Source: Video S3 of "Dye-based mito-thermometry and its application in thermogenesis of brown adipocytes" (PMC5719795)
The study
The authors develop a way to follow mitochondrial temperature in living cells with two dyes that accumulate in mitochondria. Rhodamine B methyl ester (RhB-ME) is temperature-sensitive and gets dimmer when warmer; Rhodamine 800 (Rh800) is temperature-insensitive and serves as the reference, meant to cancel the influence of membrane potential on dye concentration. They apply it to brown adipocytes.

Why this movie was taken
It records primary cultured brown adipocytes given 10 µmol/L CCCP, a proton uncoupling agent. It is a single-panel, confocal ratiometric movie in pseudocolor: each pixel shows the Rh800 to RhB-ME intensity ratio, from blue (low) to red and white (high) on the printed colour bar; a higher ratio is read as warmer. Background is black. The printed clock runs from -5.0 to 45.0 min over 50 frames, about 1 min apart; a "CCCP" label marks treatment, presumably added at time 0. Scale bar 20 µm.

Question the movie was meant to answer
Does the mitochondrial ratio signal in brown adipocytes change with CCCP, and if so when, in which direction, and how uniformly between cells?

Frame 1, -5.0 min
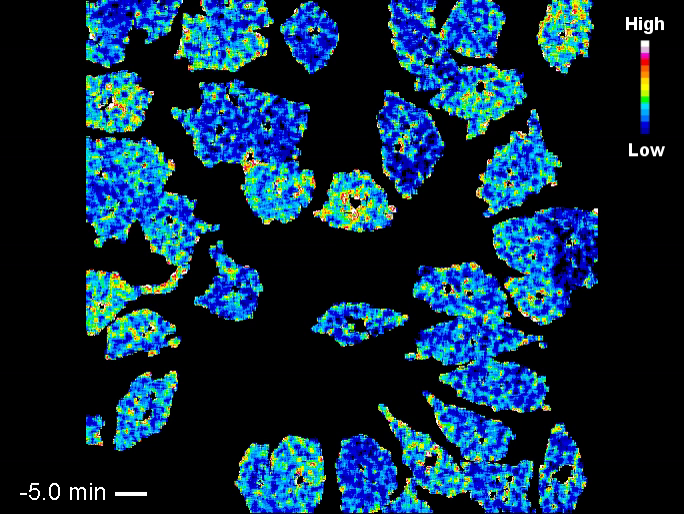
Brown adipocytes are built to make heat: their abundant mitochondria oxidise fuel, pump protons out across the inner membrane, and can let them return through UCP1 instead of ATP synthase, so the energy of the gradient is released as heat. In unstimulated cells, purine nucleotides are known to hold UCP1 largely inactive until noradrenaline-driven lipolysis supplies fatty acids. CCCP bypasses that control by ferrying protons across the membrane itself. Respiration should then accelerate and warm the mitochondria, while membrane potential falls. Both dyes are cations held by that potential, so the Rh800/RhB-ME ratio reports temperature only insofar as the two are lost equally.

Five minutes before treatment, the cells are at rest and most mitochondria give a low ratio, as expected of weakly uncoupled cells. The baseline is not uniform, however: a few cells are clearly higher than their neighbours, sometimes beside very low ones. They may differ in maturity, respiration or dye loading, so a ratio difference between cells need not be a temperature difference. Fine mottling within cells and high values along thin processes and edges probably owe much to weak dye signal there. Small gaps inside cells probably mark lipid droplets or nuclei, which lack mitochondria. Each cell's own baseline is therefore the best reference.

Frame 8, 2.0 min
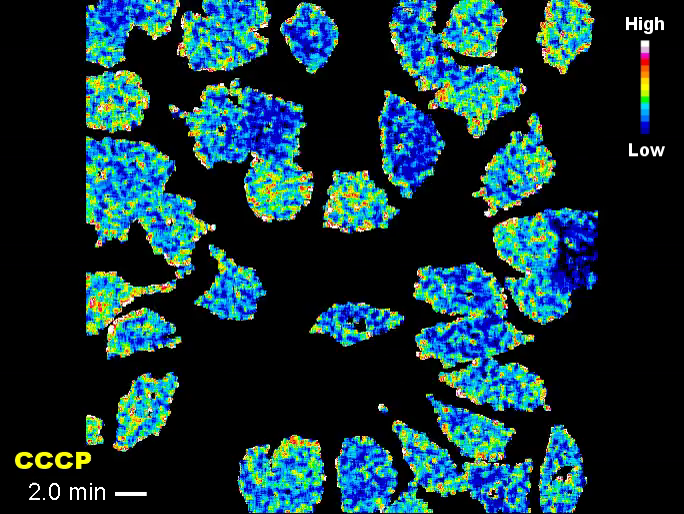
CCCP is probably now carrying protons across the inner membrane, and the first cells respond within two minutes. Ratios held steady through the five minutes before treatment, began to rise in a few cells by 1 min and were clearly higher in nearly half by 2 min, consistent with faster respiration releasing heat.

The response is uneven. In two touching pairs, one cell rises while its neighbour stays low, although both share the same medium, so the cells probably differ in respiratory capacity, uncoupling or dye handling. The cells with the highest baselines, one central, one at the upper right and two along the left edge, have gained nothing clear yet.

Many gaps inside cells also fill in at once: within a minute of treatment they shrink to little more than half their former area, and by 2 min to less than half. Nuclei and lipid droplets do not vanish that fast, so the gaps may still mark them. Dye leaving depolarised mitochondria could spread into or over these regions, although a small focus change on adding the drug would look the same. Unequal redistribution of the two dyes could therefore contribute to the rise, and heating is plausible but not yet separable from it.

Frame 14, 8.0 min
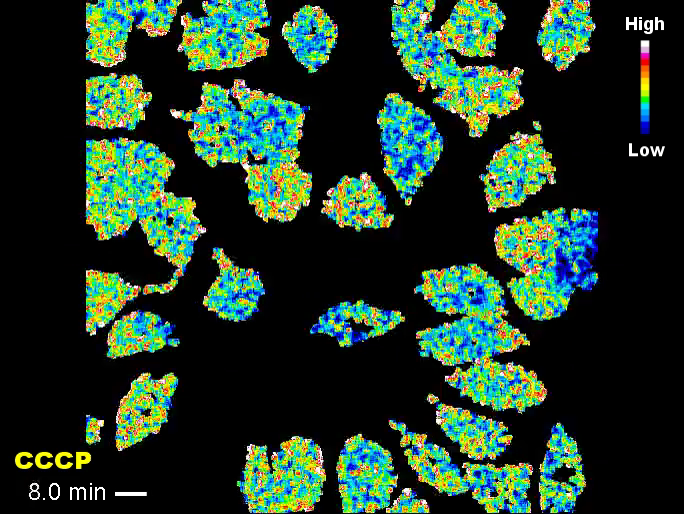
CCCP's effect is still building and spreading through the population. Nearly all cells climb gradually between 2 and 8 min, and the previously low cells, including the lagging partners in both touching pairs, now begin to rise. They differ in timing and size of response rather than failing to respond. The central high-baseline cell shows a modest increase, and the upper-right one only a slight increase.

Sustained uncoupled respiration could produce this, but heat should spread through a cell in milliseconds, or seconds in one set of measurements (PMC13219429), so a minutes-long climb would need slowly increasing respiration or CCCP entry. Slow, unequal dye loss is an alternative: in hepatocytes given CCCP, both dyes fade and RhB-ME fades far more than Rh800, giving a similar slow climb (PMC6117307). The right-edge pair's ratio step has roughly tripled since baseline and stays sharp at the shared border, which heat conduction should blur, so part of that difference is probably not thermal.

A few gaps reopen, although most remain smaller than before treatment, and the central spindle-shaped cell's gap never closed. Coarser mottling may reflect dimming dye and a noisier ratio.

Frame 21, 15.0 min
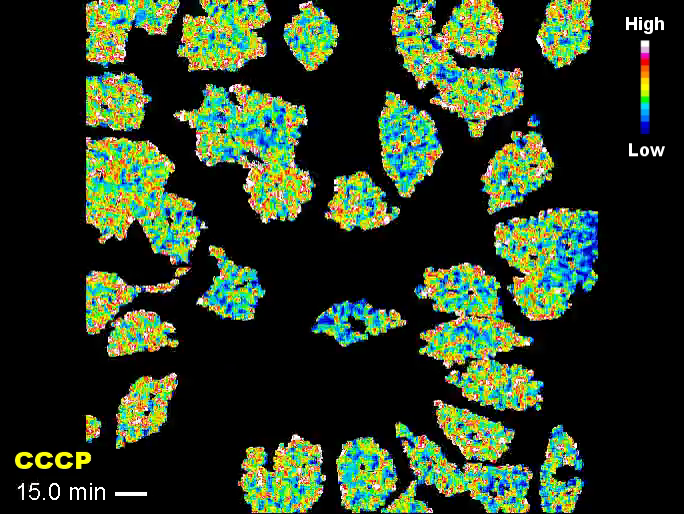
The response is slowing but has not stopped. Between 8 and 15 min the mean ratio climbs at under half its earlier rate, and nearly all cells are still higher at the end. A few early responders have levelled off, notably the right-edge pair's higher partner. Most others keep rising, including the large elongated cell above centre, the lower-ratio partner in the upper-left cluster and the low right-edge cell. Even the central spindle-shaped cell, still among the lowest, gains slightly, mainly at its right end.

The levelled cells may be approaching maximal uncoupled respiration, limited by fuel supply and electron-transport capacity, while others get there more slowly. Loss of both dyes towards a new equilibrium would slow similarly. Calculations in other work also predict that a single cell in medium can sustain far less than a degree of average warming (PMC7242542), although thermometers often report more. That favours some dye contribution.

The step within the right-edge pair has softened, but over minutes and because the low cell rises while its partner stays level, so this is probably the low cell catching up rather than heat flowing across from its neighbour.

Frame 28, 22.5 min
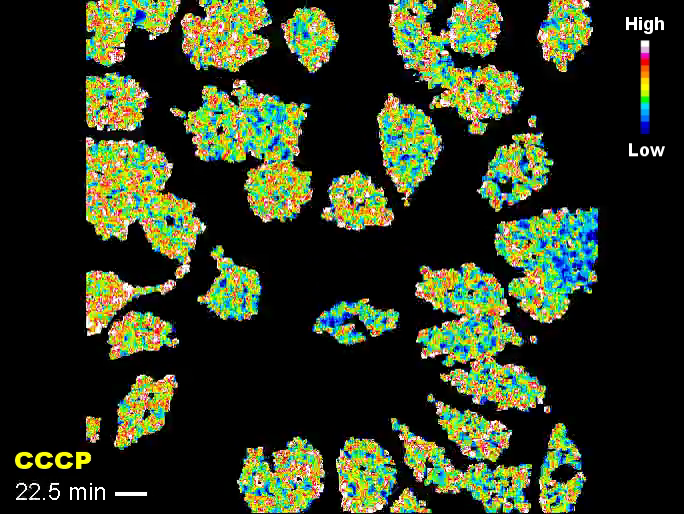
The adipocytes are still climbing slowly under CCCP and have not reached a plateau. Between 15 and 22.5 min every cell measured ends higher, by amounts that frame-to-frame flicker does not explain. Cells with high baselines take part: the central high-baseline cell gains about as much as any. The right-edge low cell and central spindle-shaped cell remain lowest, but both creep upward. The right-edge step persists and narrows little in this interval, because its partner also edges up.

Respiration that is still accelerating could raise all cells together, but protonophores usually act faster: FCCP, a close relative of CCCP, depolarised a brown adipocyte line without a lag (PMC5431191). Slow loss of both dyes towards a new distribution fits the pace at least as well.

In the small cell left of the elongated one, the gap that filled just after treatment opens and closes again, clearly at 20.5 and 21.5 min, often edged by high ratios. Dye there has probably fallen below the display threshold, so those edge values may reflect weak signal rather than hotter mitochondria.

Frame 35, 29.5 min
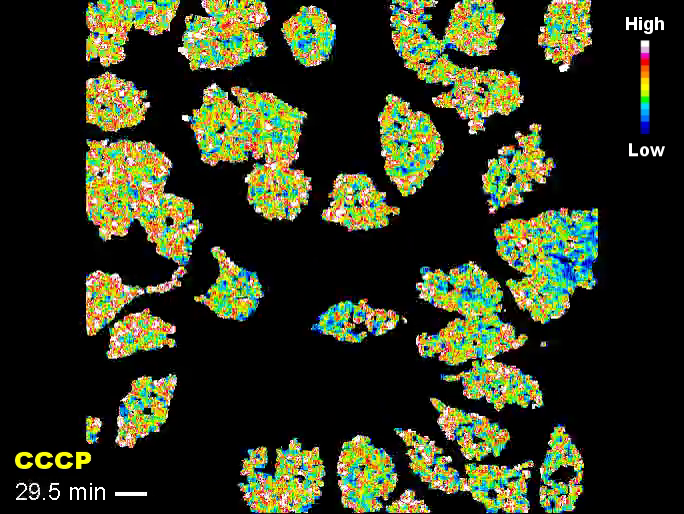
The population is nearing its plateau, with a slower shared upward creep. Between 22.5 and 29.5 min the mean ratio rises at about half the rate of the previous interval, roughly two thirds of the cells gain measurably, and none shows a sustained decline. The lower partner in the upper-left cluster rises alongside its neighbour and stays a little below it, nearly matching it only in single frames. The central spindle-shaped cell continues its slow climb and looks higher in the last two frames, mainly at its right end. The right-edge cell remains lowest; it gains slightly, most clearly in the final frame.

Late respiratory activation could raise the spindle cell, but heat should even out across one small cell almost at once. Its ends matched before treatment, yet its left end has been the lower one in nearly every frame since about 8 min. That lasting unevenness, beside a persistent gap, points to local dye content, weak signal or mitochondrial state. Slower dye re-equilibration in some cells would also explain their late gains. A slowly rising ratio is consistent with continued uncoupling, but does not show that the mitochondria stay hot.

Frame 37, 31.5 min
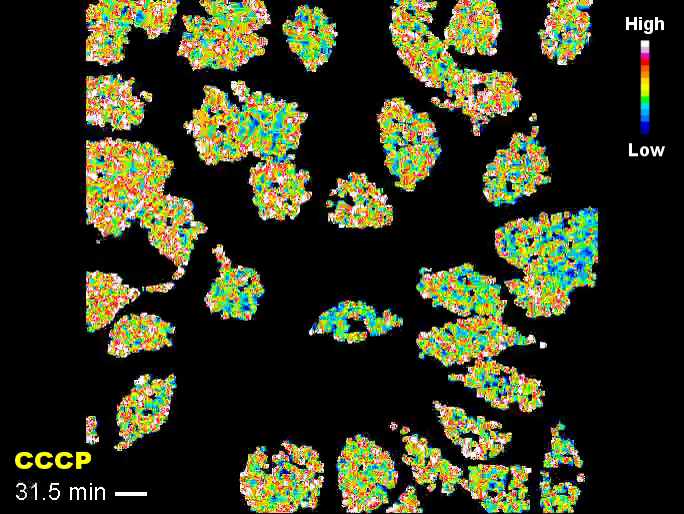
CCCP's effect persists, and the population ratio steps up a little at 31.5 min, in most cells at once. Gaps widen in the same frame, so weaker dye signal is a likelier cause than a sudden rise in respiration: where little dye is left, the ratio tends to read high. The central spindle-shaped cell's right end falls back at 30.5 min, so its late peak was a transient and not respiratory activation, although the cell as a whole remains within its slow climb. The right-edge cell looks slightly less low but remains clearly below its partner, and the gain is too small to call.

Gaps change within a minute or so. The lowest cell of the right-hand stack and the small cell left of the elongated one have more or wider gaps at 31.5 min, and the corner cell at the lower right appears split by one. Mitochondria are unlikely to vanish and return this fast. Dye signal hovering near the display threshold, or slight focus drift, is likelier, so the high values beside gaps are poor evidence of local heating.

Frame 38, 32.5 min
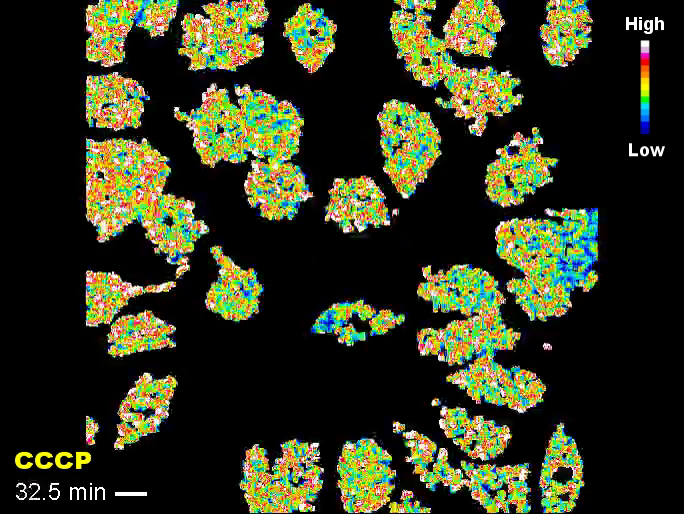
The near-plateau holds for another minute: most cells stay within their usual flicker, so the mitochondria probably remain uncoupled, with no change in respiration large enough to register. The right-edge cell looks low again and its step against the higher-ratio partner is sharp, so its extra height a minute ago was flicker on top of its slow climb. A steep difference between touching cells, after half an hour in the same CCCP, is hard to keep up by heat alone and fits a lasting difference in dye content or handling.

The spindle-shaped cell is again uneven, very low at its left end and higher at its right, which is equally hard to explain as temperature within one small cell.

Gaps largely refill in the small cell left of the elongated one, and the split corner cell rejoins around a central hole, while the spindle cell's gap opens downward. These quick reversals support threshold or focus effects over mitochondrial loss.

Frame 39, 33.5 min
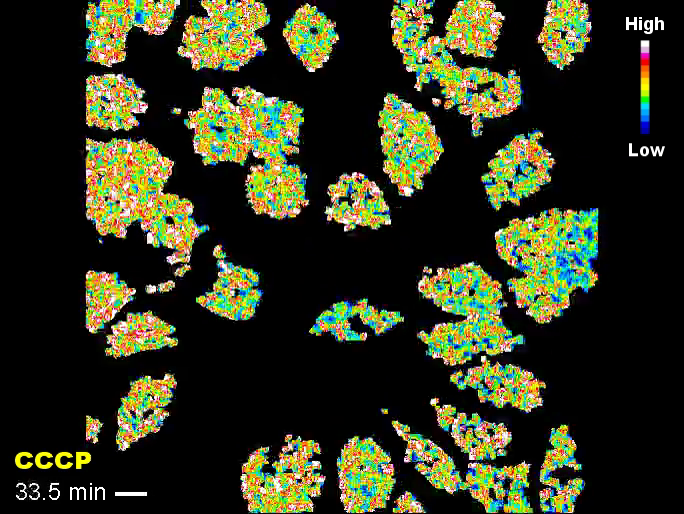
The uncoupled near-plateau continues: most cells stay within flicker, so the frames give no sign that respiration has changed further. The right-edge cell is slightly higher again but remains below its partner, and one frame cannot separate this from its earlier flicker. The spindle-shaped cell's left end rises by about a third and is no longer distinctly low. One frame cannot say whether this will last, and it does not cancel the earlier pattern, in which that end stayed lower in nearly every frame from about 8 min.

Cell outlines change more than ratios do. The thin process from the left-edge cell breaks into fragments, while the diagonal cell at the lower edge gains a continuous tapering process. Gaps reopen in the small cell beside the elongated one, and the lower-right corner cell is split again. Opposite changes within a minute argue against coordinated retraction or mitochondrial loss. Slight focus drift, or weak dye signal crossing the display threshold in thin regions, is likelier.

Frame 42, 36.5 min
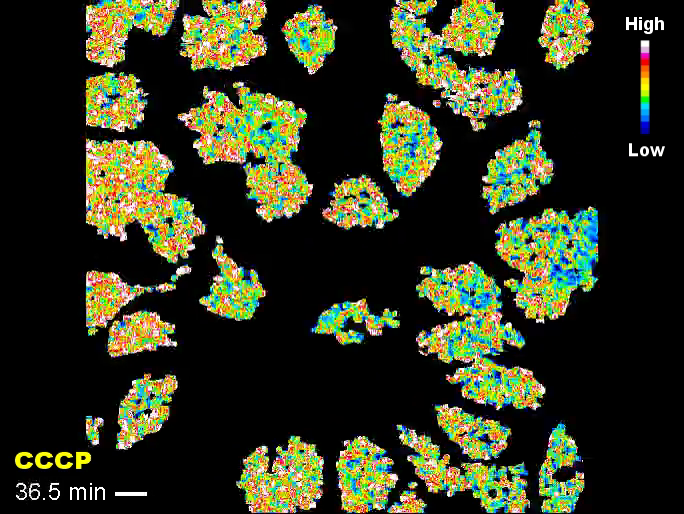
The adipocytes remain on their uncoupled near-plateau. The elongated cell above centre looks somewhat lower at 36.5 min, but it does not decline steadily through the interval, and the cells as a group hold level, so there is no firm sign of failing respiration or mitochondrial cooling. The right-edge cell rises further at 34.5 min, mainly in its upper part, but falls back by 35.5 min and its step against its partner returns. In the spindle-shaped cell, by contrast, the left end keeps the higher ratio it reached at 33.5 min.

The left-edge cell's broken process is continuous again by 35.5 min, which supports weak dye signal or focus drift rather than retraction. Not all gaps are arbitrary, however. The central spindle-shaped cell keeps its gap throughout, and the lower-right corner cell repeatedly shows one in the same place as its rim breaks and rejoins. These are probably mitochondria-poor regions, such as a nucleus or large lipid droplet, with unstable edges. That supports the original interpretation of the gaps.

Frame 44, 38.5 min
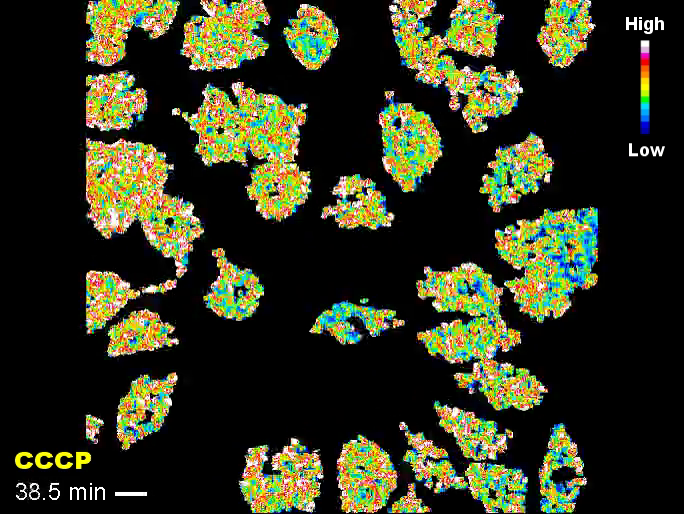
The uncoupled near-plateau continues, with no sign that respiration is failing. The elongated cell above centre moves up at 37.5 min and down again at 38.5 min, each time by little more than its usual flicker, so it gives no evidence of steady cooling. The lower partner in the upper-left cluster is also low at 36.5 and 37.5 min but nearly matches its neighbour at 38.5 min. The right-edge cell is the exception: it stays low throughout, with the same step against its partner, which fits a lasting difference in dye handling or mitochondrial state better than a heat gradient between touching cells.

The spindle-shaped cell and the lower-right corner cell each keep a central gap while the surrounding rim changes, supporting a mitochondria-poor nucleus or lipid droplet there. The left-edge cell's process now meets, or nearly meets, a tail from the cell above. The two were joined in the same way before treatment, so dye in these thin extensions has probably just recrossed the display threshold, and growth is not needed to explain it.

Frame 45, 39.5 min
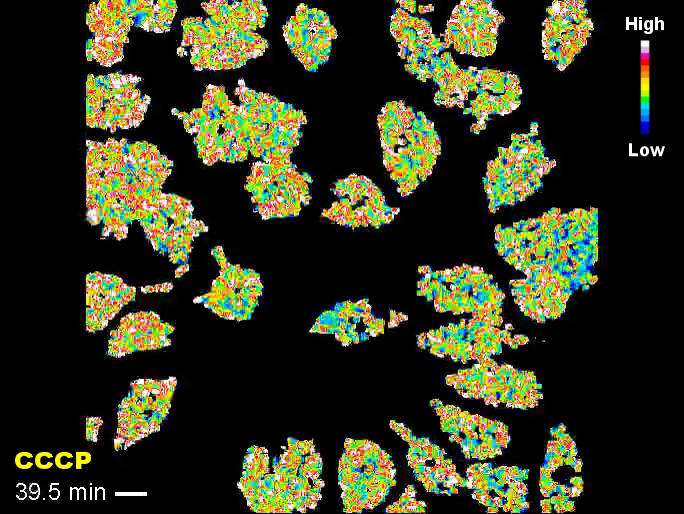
The adipocytes stay on their uncoupled near-plateau, with most cells within their usual flicker and no sign that respiration is failing. The right-edge cell looks somewhat less low against its partner, but it is still below it, and earlier changes of this size did not last.

In the spindle-shaped cell, the left end is again well below the right, although higher than before 33.5 min. Because this pattern keeps recurring and heat could hardly sustain it within one small cell, local dye content or mitochondrial state is the likelier cause. The cell's right tip now appears as a detached, high-ratio island, probably a thin region where weak dye signal inflates the ratio.

The left-edge cell's process has separated from both neighbouring cell bodies, so the link seen a minute ago was not growth. The spindle's gap persists, as a nucleus or lipid droplet would, whereas the gap in the rounded cell to its left has filled.

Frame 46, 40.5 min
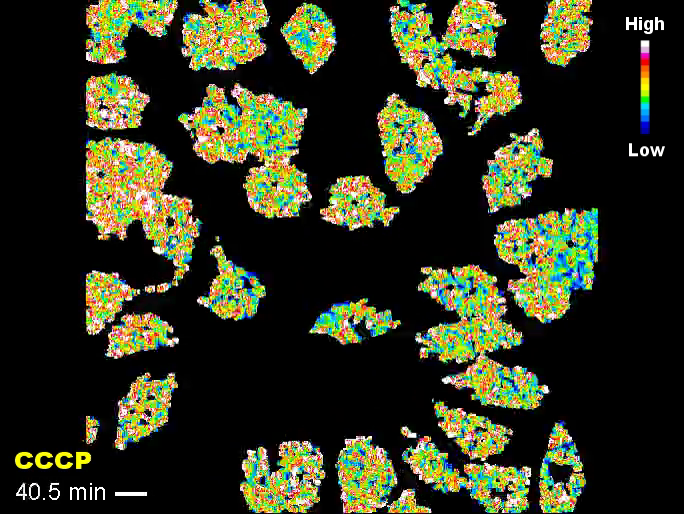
The adipocytes remain on their uncoupled plateau, with no population-wide rise or fall to suggest that respiration has changed. The right-edge cell is still low and the step against its partner persists, so its slightly higher look a minute ago was again flicker. The spindle-shaped cell's left end also stays low, which adds a little support for a local difference in dye content or mitochondrial state.

The spindle's right tip has rejoined the cell and now shows mixed ratios, so the detached, high-ratio island was not a hot compartment. In the elongated cell, the central gap has filled with many low-ratio pixels. Weak dye signal therefore probably scatters the ratio both ways, rather than only inflating it as the last note implied.

The left-edge cell's process is linked to the tail above again, while the lower-edge diagonal cell's process fragments and a notch opens in the upper-right cell. Such opposite changes within a minute fit threshold or focus effects better than growth or retraction.

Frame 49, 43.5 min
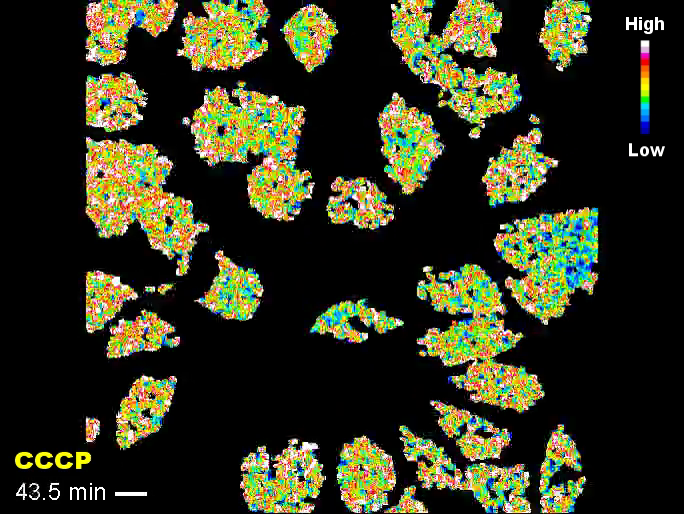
The adipocytes remain on their uncoupled plateau, with no shared rise or fall to suggest a change in respiration. The right-edge cell stays low in every frame and its step against its partner persists, again fitting a lasting difference in dye handling or mitochondrial state better than heat between touching cells. The cell just above that pair looks higher in the last two frames, a change still too brief to separate from flicker.

The spindle-shaped cell keeps its gap, which opens downward and leaves an arch of signal, as a mitochondria-poor nucleus or lipid droplet under a thin rim would. The small cell beside the elongated one instead fills at 42.5 min and shows wide gaps a minute later, faster than mitochondria would plausibly disappear. The left-edge cell's process is continuous at 41.5 min, then breaks and shrinks to fragments. Dye or focus near the display threshold remains likelier than retraction, given its earlier recoveries.

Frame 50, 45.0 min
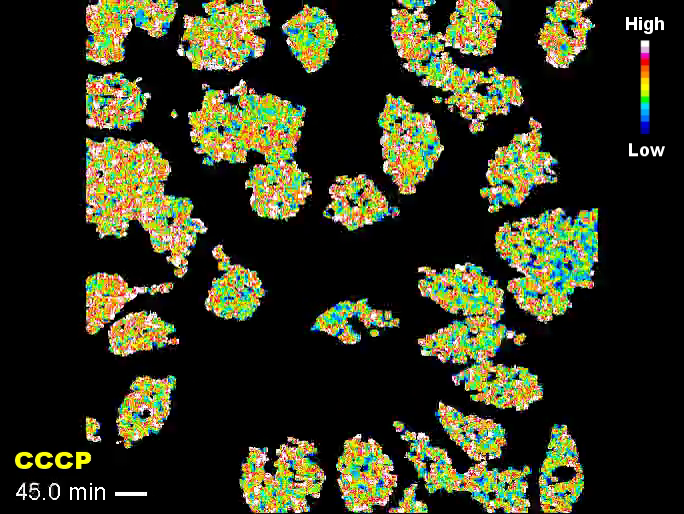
The movie ends with the adipocytes still near their plateau, so CCCP's effect has lasted about 45 minutes with no shared decline, as expected if the mitochondria stay uncoupled. The cell above the right-edge pair dips slightly but keeps most of its recent rise. The right-edge cell looks less low in both upper and lower parts and its step is softer, but it is still below its partner, and similar single-frame rises have reversed.

The left-edge cell's process is continuous again, so it had not retracted, and the small cell beside the elongated one has refilled only in part. The lower-right corner cell closes around its central gap and the spindle-shaped cell keeps its own, consistent with mitochondria-poor regions.

Overall, CCCP raises the ratio in every cell followed, most within minutes, with cell-specific baselines, delays and sizes of response. Uncoupled respiration probably contributes heat, but the slow climb, persistent differences between touching cells and growing loss of displayed signal at gaps and thin processes suggest that dye redistribution contributes too. This movie alone cannot separate them.

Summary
Brown adipocyte mitochondria oxidise fuel to pump protons, and make heat when those protons return without driving ATP synthesis. CCCP provides that return path without UCP1, so it should speed respiration while collapsing the potential that holds both dyes in the mitochondria.

From -5 min until treatment, the cells kept steady but unequal ratios, mostly low. A few rose by 1 min, nearly half by 2 min, and nearly all had climbed by 8 min, including slower partners in touching pairs. The climb then slowed without stopping: on the display scale, the mean had made just under half of its final rise by 8 min, about two thirds by 15 min, four fifths by 22.5 min and nine tenths by 29.5 min. It was nearly flat from about 31.5 min, with no shared decline up to 45 min. The right-edge cell and central spindle-shaped cell stayed lowest, though both kept creeping up and ended well above their own baselines.

The sustained rise fits continued uncoupling, probably with some heating. From about 2 min the displayed cell area shrinks by about an eighth, and late in the movie the mean ratio tends to be higher in frames with wider gaps. Weakening dye signal therefore probably contributes too.

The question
Partly answered. The ratio clearly changes: it rises within 1–2 min of treatment, fastest up to about 8 min, keeps climbing more slowly to about 30 min, then nearly levels to 45 min. Comparing -5.0, 8.0, 22.5 and 31.5 min shows the decelerating rise, and 32.5, 39.5 and 45.0 min show the near-plateau. Direction is uniform in the 31 cells followed, but timing and size are not. Initially low cells tend to gain most; the upper-right high-baseline cell gains least, but it does rise, slowly from about 5–8 min. The right-edge cell is still visibly low at 32.5 min. Whether the rise is warming remains unresolved: the movie shows no separate dye channels, vehicle control or calibration in depolarised cells. In hepatocytes given CCCP, both dyes fade and RhB-ME fades far more (PMC6117307), and in this study's noradrenaline movie both dyes dim in responding cells, so Rh800 is not a fixed reference. White, top-of-scale pixels, about a fifth of the signal late on, may also hide further increases.

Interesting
1. Most cells converge in part: low starters gain up to about twice as much as the highest starter, and spread narrows by about a third once the right-edge and spindle cells are set aside. High starters may already be partly uncoupled, or dye loading may differ and the display may saturate. The pattern is fairly sure, its cause uncertain. Plot raw gain against baseline, with TMRM and UCP1 staining in the same cells, and compare UCP1-null adipocytes.

2. The step between touching right-edge cells roughly triples by 8 min, softens gradually and is still present at the end. The spindle cell's ends match before treatment, but afterwards its left end is lower in nearly every frame. Heat should spread far faster, so dye content or mitochondrial state probably differs. I am fairly confident of the step and moderately confident of the spindle pattern, because its thin right end flickers. Image each dye separately and use a fluorescence-lifetime thermometer.

3. The climb takes tens of minutes, although the related uncoupler FCCP depolarised a brown adipocyte line without a lag (PMC5431191). Respiration could build gradually, or the dyes could leave at unequal rates; I favour a substantial share of dye loss, with moderate confidence. Block respiration with rotenone plus antimycin before CCCP: a persisting rise would implicate dye loss. Measure oxygen consumption in parallel.

